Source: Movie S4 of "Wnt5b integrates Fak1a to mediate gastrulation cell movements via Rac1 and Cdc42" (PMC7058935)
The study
The authors reduce the focal adhesion kinase Fak1a in zebrafish embryos with a translation-blocking morpholino (tMO1), study cell movements during gastrulation, and test how Fak1a relates to Wnt5b.

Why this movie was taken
The text lists Movie S4 as a DIC recording of lateral cells, but the frames show bright cells on a dark field, which fits the transplantation series (text Movies S5 to S8). In that series, donors received rhodamine dextran plus 5 ng of standard control or fak1a morpholino. Their cells were transplanted at sphere stage into unlabelled hosts, either untreated or fak1a morphant. Which of the four donor and host combinations this is remains unsure. The bright signal should be rhodamine dextran, a tracer marking donor cells; host cells are unlabelled. Single panel, epifluorescence, greyscale. The series was recorded for 30 min; frame interval and scale are not given. Published snapshots have the animal pole at the top and vegetal pole at the bottom; this is not confirmed here.

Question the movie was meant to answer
How do transplanted lateral hypoblast cells change shape, extend protrusions and move during gastrulation, and in which directions?

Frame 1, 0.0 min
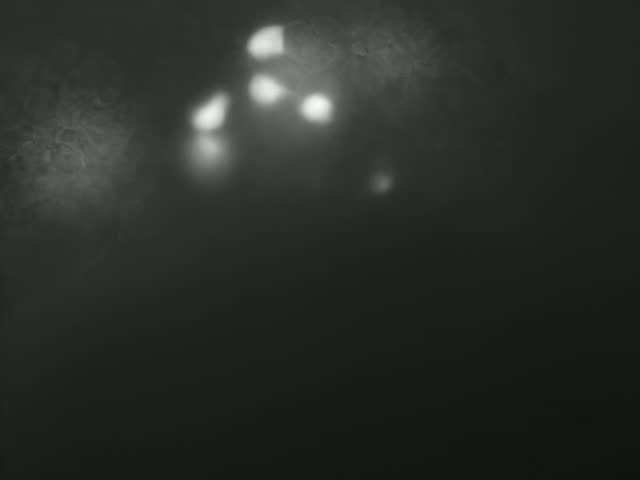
Scattered donor cells, marked by rhodamine dextran, sit singly among unlabelled host cells in what should be the lateral hypoblast of a gastrulating zebrafish embryo. Hypoblast cells internalise at the margin and move between the epiblast and the yolk, first mostly toward the animal pole and later converging dorsally. In other work, they do so by pushing out actin-based protrusions, gripping neighbours through cadherins and matrix through integrins, and pulling forward. Fak1a, a kinase at integrin adhesions, helps turn those contacts over and relays signals to actin and myosin. Transplantation asks whether a cell's motility depends on its own Fak1a or on that of its surroundings, though which donor and host pairing this is remains unknown.

At the start the donors are not uniform. One is drawn out to a blunt taper, suggesting polarisation; another has a round body with a thin point extending toward a nearby, nearly round donor, which could be a protrusion or a trailing tether. A fourth is angular, with one straight edge, probably pressed against unseen hosts. Two fainter donors lie out of focus, probably at other depths. A single frame cannot reveal which ends lead, so direction and persistence remain open.

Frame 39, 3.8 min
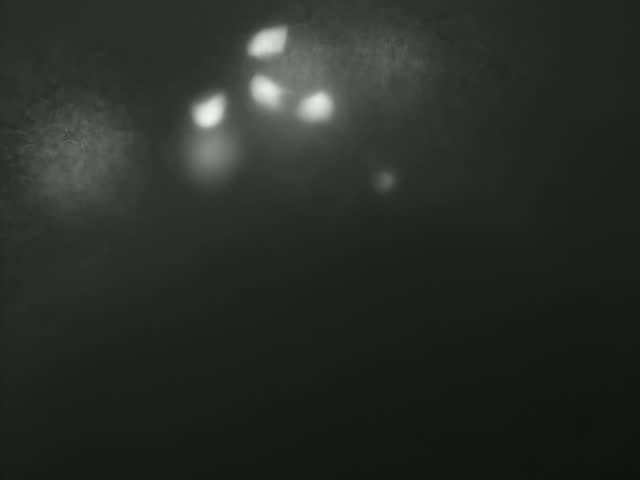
The donor cells are remodelling their shapes faster than they travel: over nearly four minutes none of the sharp ones moves as far as its own length. The nearly round donor breaks symmetry, its neighbour-facing side drawing out into a broad taper from about two minutes. The neighbour keeps its fine thread throughout, while its body lengthens obliquely beside it. That persistence fits an adhesive tether or a stabilised protrusion better than a brief exploratory filopodium, though contact between the two remains unproven. The angular donor turns its straight edge into an oblique point. The tapered donor shortens instead, its blunt end drawing up while its tip stays nearly in place, as if contracting toward an anchored end.

Probably local actin pushing and actomyosin contraction take turns in each cell, though squeezing by unseen hosts could also reshape them. The protrusions point in different directions, so there is no shared heading yet, and shape change alone cannot reveal how Fak1a contributes.

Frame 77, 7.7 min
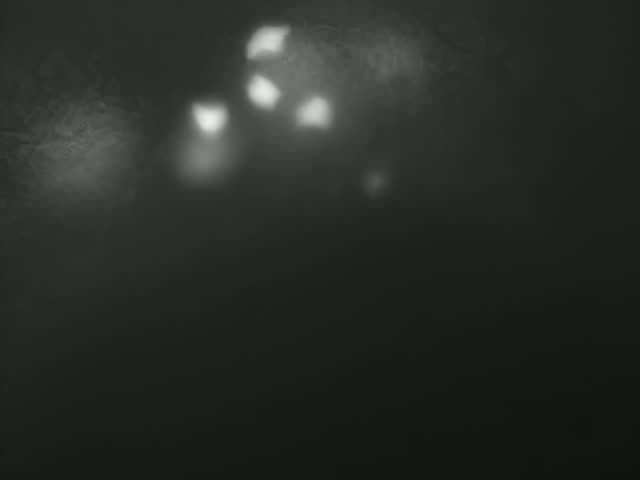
The sharp donor cells keep replacing one protrusion with another without turning them into sustained travel. The neighbour loses its fine thread, which shortens from about five minutes and is nearly gone by seven, while its oblique body compacts. This weakens my stable-tether reading: the thread looks more like a long-lived but retractable protrusion, and its loss brings the two donors no closer, so it shows no sign of having hauled them together.

The once-round donor replaces its neighbour-facing taper with a flattened base on another side, where small points appear first at one corner, then the other. The donor beside the large out-of-focus cell broadens its single tip into a wide two-cornered edge, yet its body shifts slightly away from that edge, so width alone does not mark the front. The remaining sharp donor stretches between two corners with a hollowed flank, as if under tension between anchorages.

The faint distant donor makes the fastest move: around 5.0 to 5.4 minutes it shifts by over half its width, then drifts partly back. The sharp donors do not jump with it, so this is local, perhaps a push from a host cell.

Probably adhesions form and release as actin pushes at new sites, but no shared direction emerges.

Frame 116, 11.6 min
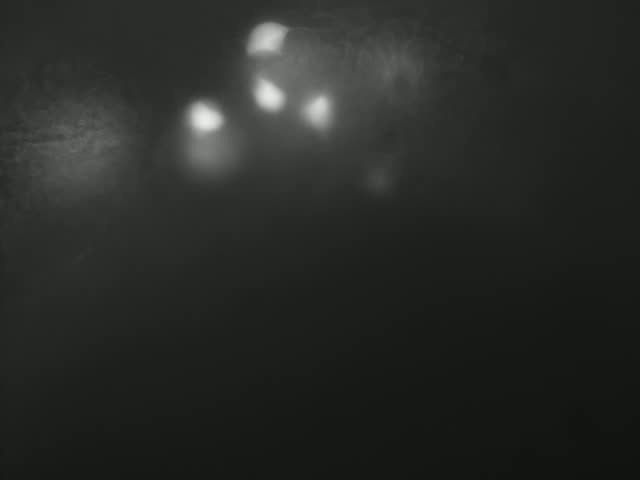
The donor cells still spend most of their activity on turning over protrusions, with only small and diverging displacements. The donor that lost its thread draws in its side corner by about nine minutes and forms a point on the flank facing the previously hollow-sided donor. From about 10.5 minutes it also pushes out small, dim lobes from the opposite flank, clearest at 11.1 minutes, each withdrawn within about half a minute. That speed suits pressure-driven blebs better than adhesive protrusions. Zebrafish mesendoderm progenitors mix blebs with filopodia and lamellipodia (PMC2994655), but dextran shows only cytoplasm, so this remains a guess. The point persists while the body shifts slightly toward the lobes, so it could be a trailing attachment rather than a leading protrusion.

The donor with the flattened base withdraws one basal corner and narrows toward the other, probably releasing one contact while keeping its opposite. The one beside the large blurred cell loses its two-cornered edge, swinging its bulk to one side as the blurred cell edges the opposite way. The hollow-sided donor bulges into a dome with its corners largely held, probably as tension eases or hosts push from beneath.

These opposing shifts argue against simple whole-field drift. No common heading emerges yet.

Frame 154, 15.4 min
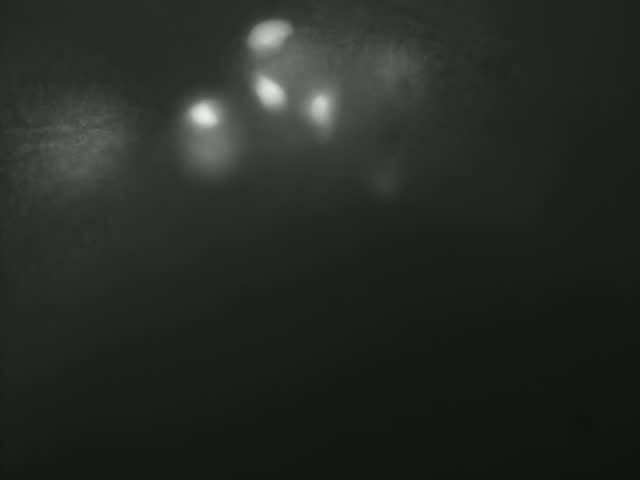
Three of the four sharp donor cells are now elongating, and for the first time all four edge the same way, though by only about a tenth of a cell length. The faint distant donor shifts the opposite way, so whole-field drift is not the full explanation, but flow of the surrounding hosts could carry them.

The donor that lost its thread keeps pushing out short-lived lobes from the flank opposite its point, at about 12.0, 12.8, 13.7 and 14.5 minutes. They emerge at slightly different places and each is taken back before the next, so contraction probably keeps reloading pressure behind a weak stretch of cortex. Its body slims and moves slightly toward the point, away from the lobes. The lobes are therefore not pulling it along, and my trailing-attachment reading of the point weakens.

The donor with the narrowed base loses its side corner by about 13.5 minutes and draws its remaining corner into a dim tail while its body shifts away, which fits a rear attachment being stretched. The dome-shaped donor rounds off its hollow edge and lengthens toward one corner, probably as contacts on that edge release. The donor beside the large blurred cell becomes smaller, either by contracting or by tilting into depth.

Sustained travel is still not evident.

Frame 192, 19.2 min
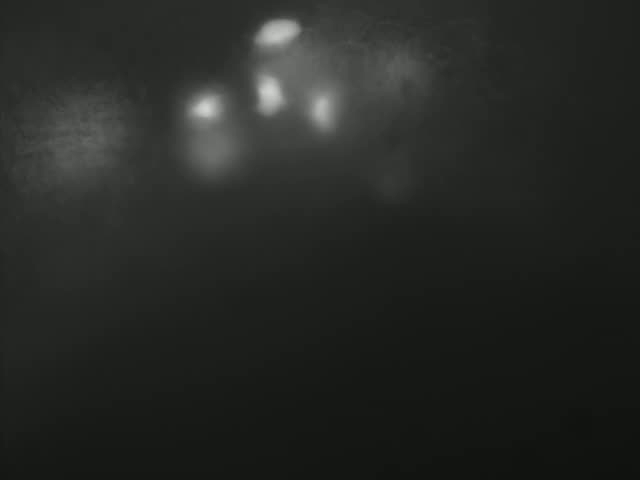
The donor cells lose the brief shared heading of the last interval as two of them go their own ways and two stall. The dome-shaped donor slims into a spindle and advances along its long axis by about a quarter of its length, the clearest alignment of shape with movement so far. The donor beside the large blurred cell also shifts by about a quarter of its length while drawing out sideways, so its movement does not follow its elongation. The broad out-of-focus glow beyond it drifts the same way, so tissue or embryo movement could be carrying it.

The donor that lost its thread stays nearly in place. Its point toward the dome-shaped donor blunts, while the flank that lobed earlier spreads from about 18 minutes and at 19.1 minutes throws out a larger lobe, flanked by notches, within about ten seconds. Such sudden filling on an already lobing side fits another bleb, with contraction or host contacts pinching its base, better than a newly chosen front.

The tailed donor fills its dim tail as its body lengthens into it, so I no longer read that tail as simply a stretched rear attachment, although tilting in depth could contribute.

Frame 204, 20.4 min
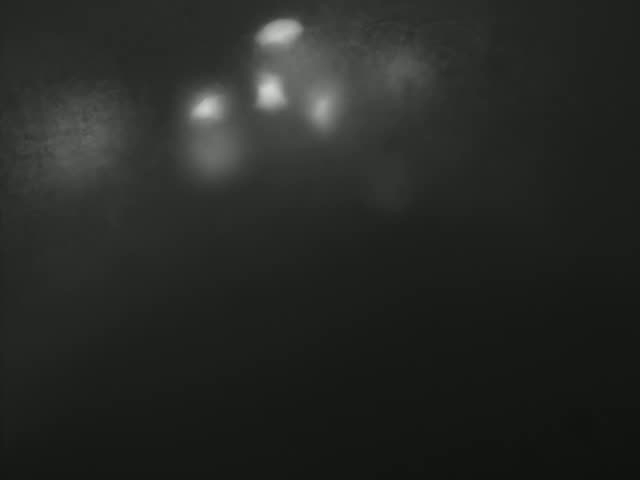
The donor that lost its thread takes back its large lobe almost as soon as it formed. The lobe is gone by about 19.5 minutes, having lasted only 20 to 30 seconds, and by 20 minutes a shorter, squarer body stands on a flat base with a small point at each corner. So brief a lobe, like the smaller ones before it on the same flank, is best read as a bleb, pushed out by internal pressure and reclaimed as cortical actomyosin reassembles, although dextran reports neither pressure nor actin. The corners probably mark contacts that hold while the edge between them draws in, although unseen hosts could flatten it.

The donor beside the large blurred cell turns its long axis from sideways to oblique, sharpening the point nearest that cell with hardly any displacement. The tailed donor's tip varies without a lasting gain, and its dimming may be a tilt in depth. The spindle-shaped donor keeps its form and continues in the same direction at close to its earlier pace, adding about a twentieth of its length in just over a minute. It is the only donor whose polarised shape and movement have stayed aligned.

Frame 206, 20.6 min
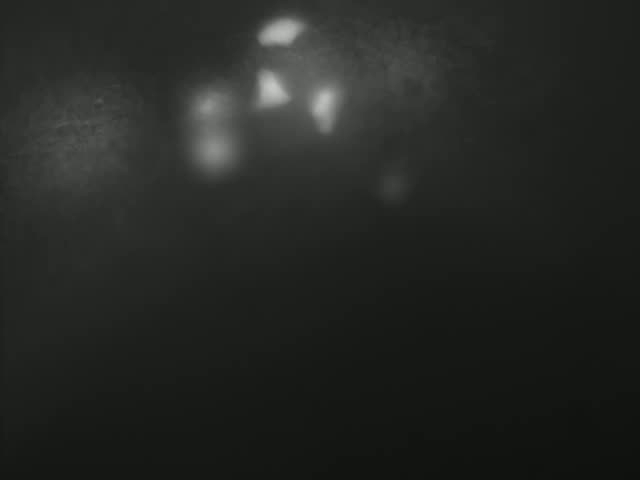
The donor cells probably did not all remodel in these few seconds. The focal plane has shifted to another depth, because the donor beside the large blurred cell loses its outline just as that cell, the tailed donor and the faint distant donor all become more compact and distinct. The donors therefore occupy several layers of the tissue, and this jump cannot be read as movement or a change in dye content.

At the new level, the tailed donor has a blunt tail and a shoulder facing the donor that lost its thread, so its earlier dimming was at least partly a matter of depth. That neighbour now appears triangular, with its basal corners still present and one reaching toward the tailed donor, while the spindle-shaped donor shows a pointed end and a hollowed flank. Some real protrusion or contraction may be mixed in, but different levels of an irregular cell could look this way. My earlier label "deep" for the blurred cells assumed a direction that the movie does not establish.

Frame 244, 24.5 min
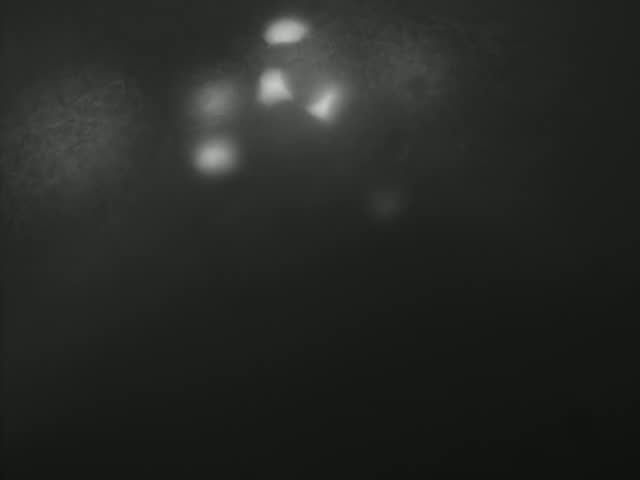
The tailed donor is repolarising: it withdraws its blunt tail by about 22 to 22.5 minutes while the shoulder facing the triangular donor grows into an oblique point that persists to 24.5 minutes. The sequence supports a true change of protrusive side rather than focus alone. Probably actin pushes at the shoulder as actomyosin retracts the released tail, though hosts could squeeze the cell. The point narrows the gap to the triangular donor's remaining sharp corner, but contact is not visible.

The triangular donor blunts its apex and becomes four-sided with little displacement. The spindle-shaped donor smooths its pointed end but stays just as elongated, and it keeps advancing until about 23.5 minutes before it stalls. Since about 15 minutes it has covered nearly half its length in one direction. That resembles the runs between reorienting tumbles described for transplanted zebrafish mesendoderm cells (PMC5010735), although host flow could carry it too.

The faint distant donor moves away from the sharp group by roughly half its blurred width, mostly after 22.5 minutes, and the large blurred cell shifts slightly the same way. Either active migration or host flow could separate them. The large cell also grows steadily more compact while the faint one blurs further, so it is probably moving or gathering its cytoplasm toward the focal plane.

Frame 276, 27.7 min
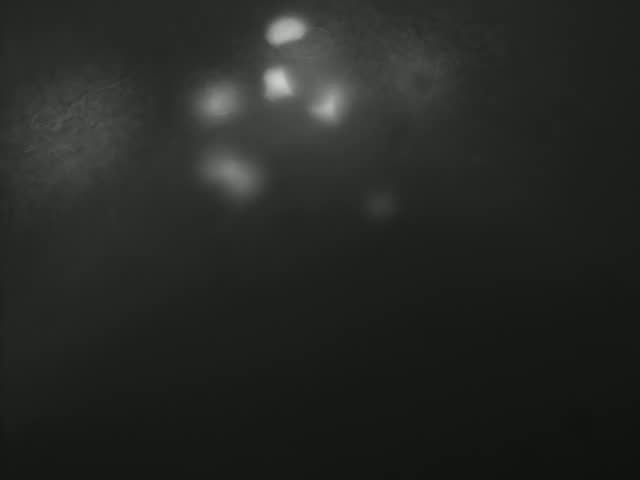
The large blurred donor is now the most active cell, throwing its bulk from one end to another. By about 26 minutes, most of its dextran-filled body has moved away from the sharp donors, leaving a narrower part angled back toward them. It turns broad and dim around 27 minutes, then within about 20 seconds gathers a compact round mass at the opposite end, nearer the sharp donors, with a dimmer part trailing behind. By 27.7 minutes that mass has dispersed, and the cell lies along nearly the opposite diagonal with its fuller end toward the faint distant donor. A small focus change may add to the dimming, but other donors change far less, so these swings are mainly its own. Cytoplasm may be flowing into successive bleb-like lobes; tumbling or early division is possible, but no furrow is resolved.

The tailed donor keeps its point toward the triangular donor without advancing that way, so repolarisation has not produced travel. The triangular donor holds its sharp corner while its opposite flank hollows, as if tensed between contacts, and shifts by about a fifth of its length. The oval donor briefly bends, then fills out. The distant donor edges back slightly, so its earlier separation was not persistent.

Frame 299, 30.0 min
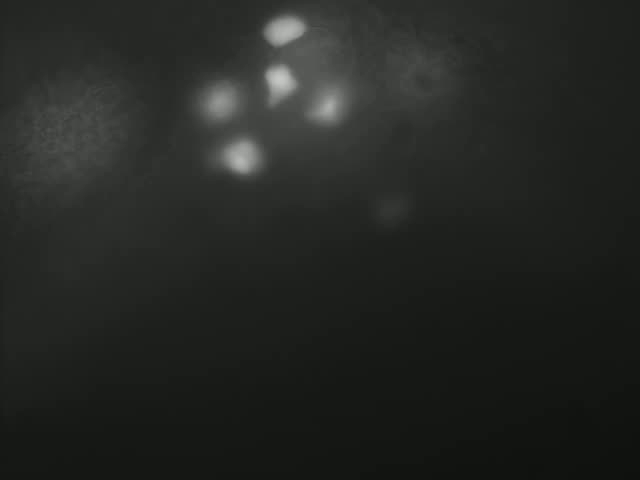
The large donor brings a compact, rounded body into focus within about 25 seconds, around 28.5 minutes, leaving a dim shoulder on the side away from the sharp donors. Its neighbours barely sharpen, so focus alone is unlikely. It may have pushed a pressure-driven lobe into this plane, then filled it with cytoplasm, or tumbled between layers. Mitotic rounding is possible, but no division follows, and by 30 minutes its outline is uneven again.

The triangular donor switches its protrusive side: the corner facing the tailed donor draws in, while the opposite basal corner fluctuates, then lengthens into a taper pointing roughly toward the large donor as the body above rounds. The tailed donor keeps its point, yet the gap to its neighbour does not close, so that point has not recruited a partner.

The oval donor hardly moves, and the distant one drifts away again. The sharp donors thus end the recording still reshaping actively, each roughly 0.4 to 0.7 of a cell diameter from where it began and all displaced toward the same side. That slow common shift could be migration or tissue flow; within this recording alone, Fak1a's contribution stays open.

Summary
Hypoblast cells are thought to travel by pushing out actin-driven protrusions, holding neighbours or matrix, and contracting behind. Here dextran-filled donors remodelled continually but gained little ground. One donor kept a fine thread to about 7 min, then from about 10.5 min pushed brief lobes from one flank, each lasting about half a minute or less. The angular donor hollowed one edge, domed by 11.6 min and became a spindle by 19.2 min; from about 15 to 23.5 min it advanced nearly half its length, then stalled as a smooth oval. The once-round donor drew out a tail, withdrew it by about 22.5 min and kept a point on another side. The large out-of-focus donor stayed nearly in place until about 24.5 min, then swung its bulk from end to end and shifted by about its width.

All six donors ended toward the same side, the sharp ones by a net 0.4 to 0.7 of a cell diameter. Tissue flow or embryo drift could explain this. A focus change at 20.6 min complicates comparisons.

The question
The movie answers partly. Shape change is clear: donors alternate between round, angular, tapered and spindle forms within minutes (0.0, 11.6, 19.2, 24.5 and 30.0 min). Protrusions are mostly short, form on different sides and are often replaced, and they predict displacement poorly. The spindle-shaped donor is the exception.

Movement is slow. Besides the common sideways shift, three sharp donors and a broad out-of-focus glow moved one way, the once-round donor hardly moved on that axis, and the faint distant donor moved the opposite way by more than its own width. If published orientation applies, these directions are animalward and vegetalward, but that is unconfirmed. In three other fluorescent recordings from the study, sampled donors moved about two diameters (Movie S3 file), two to over three (S5) and under one (S6) in about 30 min, so this one is among the slower two. The file labels do not match the text (the S7 file is DIC), pairings are unknown and host flow is not removed, so the difference cannot be assigned to Fak1a.

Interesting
First, one donor lobed repeatedly from the same flank (about 10.5, 11.1, 12.0, 12.8, 13.7 and 14.5 min, then a larger lobe at 19.1 min, gone by 19.5) while hardly travelling. These could be blebs. In transplanted zebrafish mesendoderm cells, blebbing rises during tumbles and actin-rich protrusions mark runs (PMC5010735), and weaker membrane-cortex attachment gives more blebs and less directed migration (PMC2994655). Confidence is moderate, because dextran shows only cytoplasm. Imaging membrane and F-actin markers together would show whether the membrane detaches before actin returns.

Second, most sharp donors and the distant donor separated over 30 min (compare 0.0 and 30.0 min). Since they occupy different focal levels, tissue layers may shear past each other. I am fairly sure of the separation but unsure of its cause. Light-sheet tracking of donors and labelled host nuclei would separate active migration from host flow.

Third, the large donor's late swings and compact rounding (24.5 to 30.0 min) could be bleb-based movement, tumbling or early mitosis. The shift is clear, and the other donors show no matching focus change, but its cause is not known. Three-dimensional imaging with membrane and histone markers, continued beyond 30 min, would distinguish these.

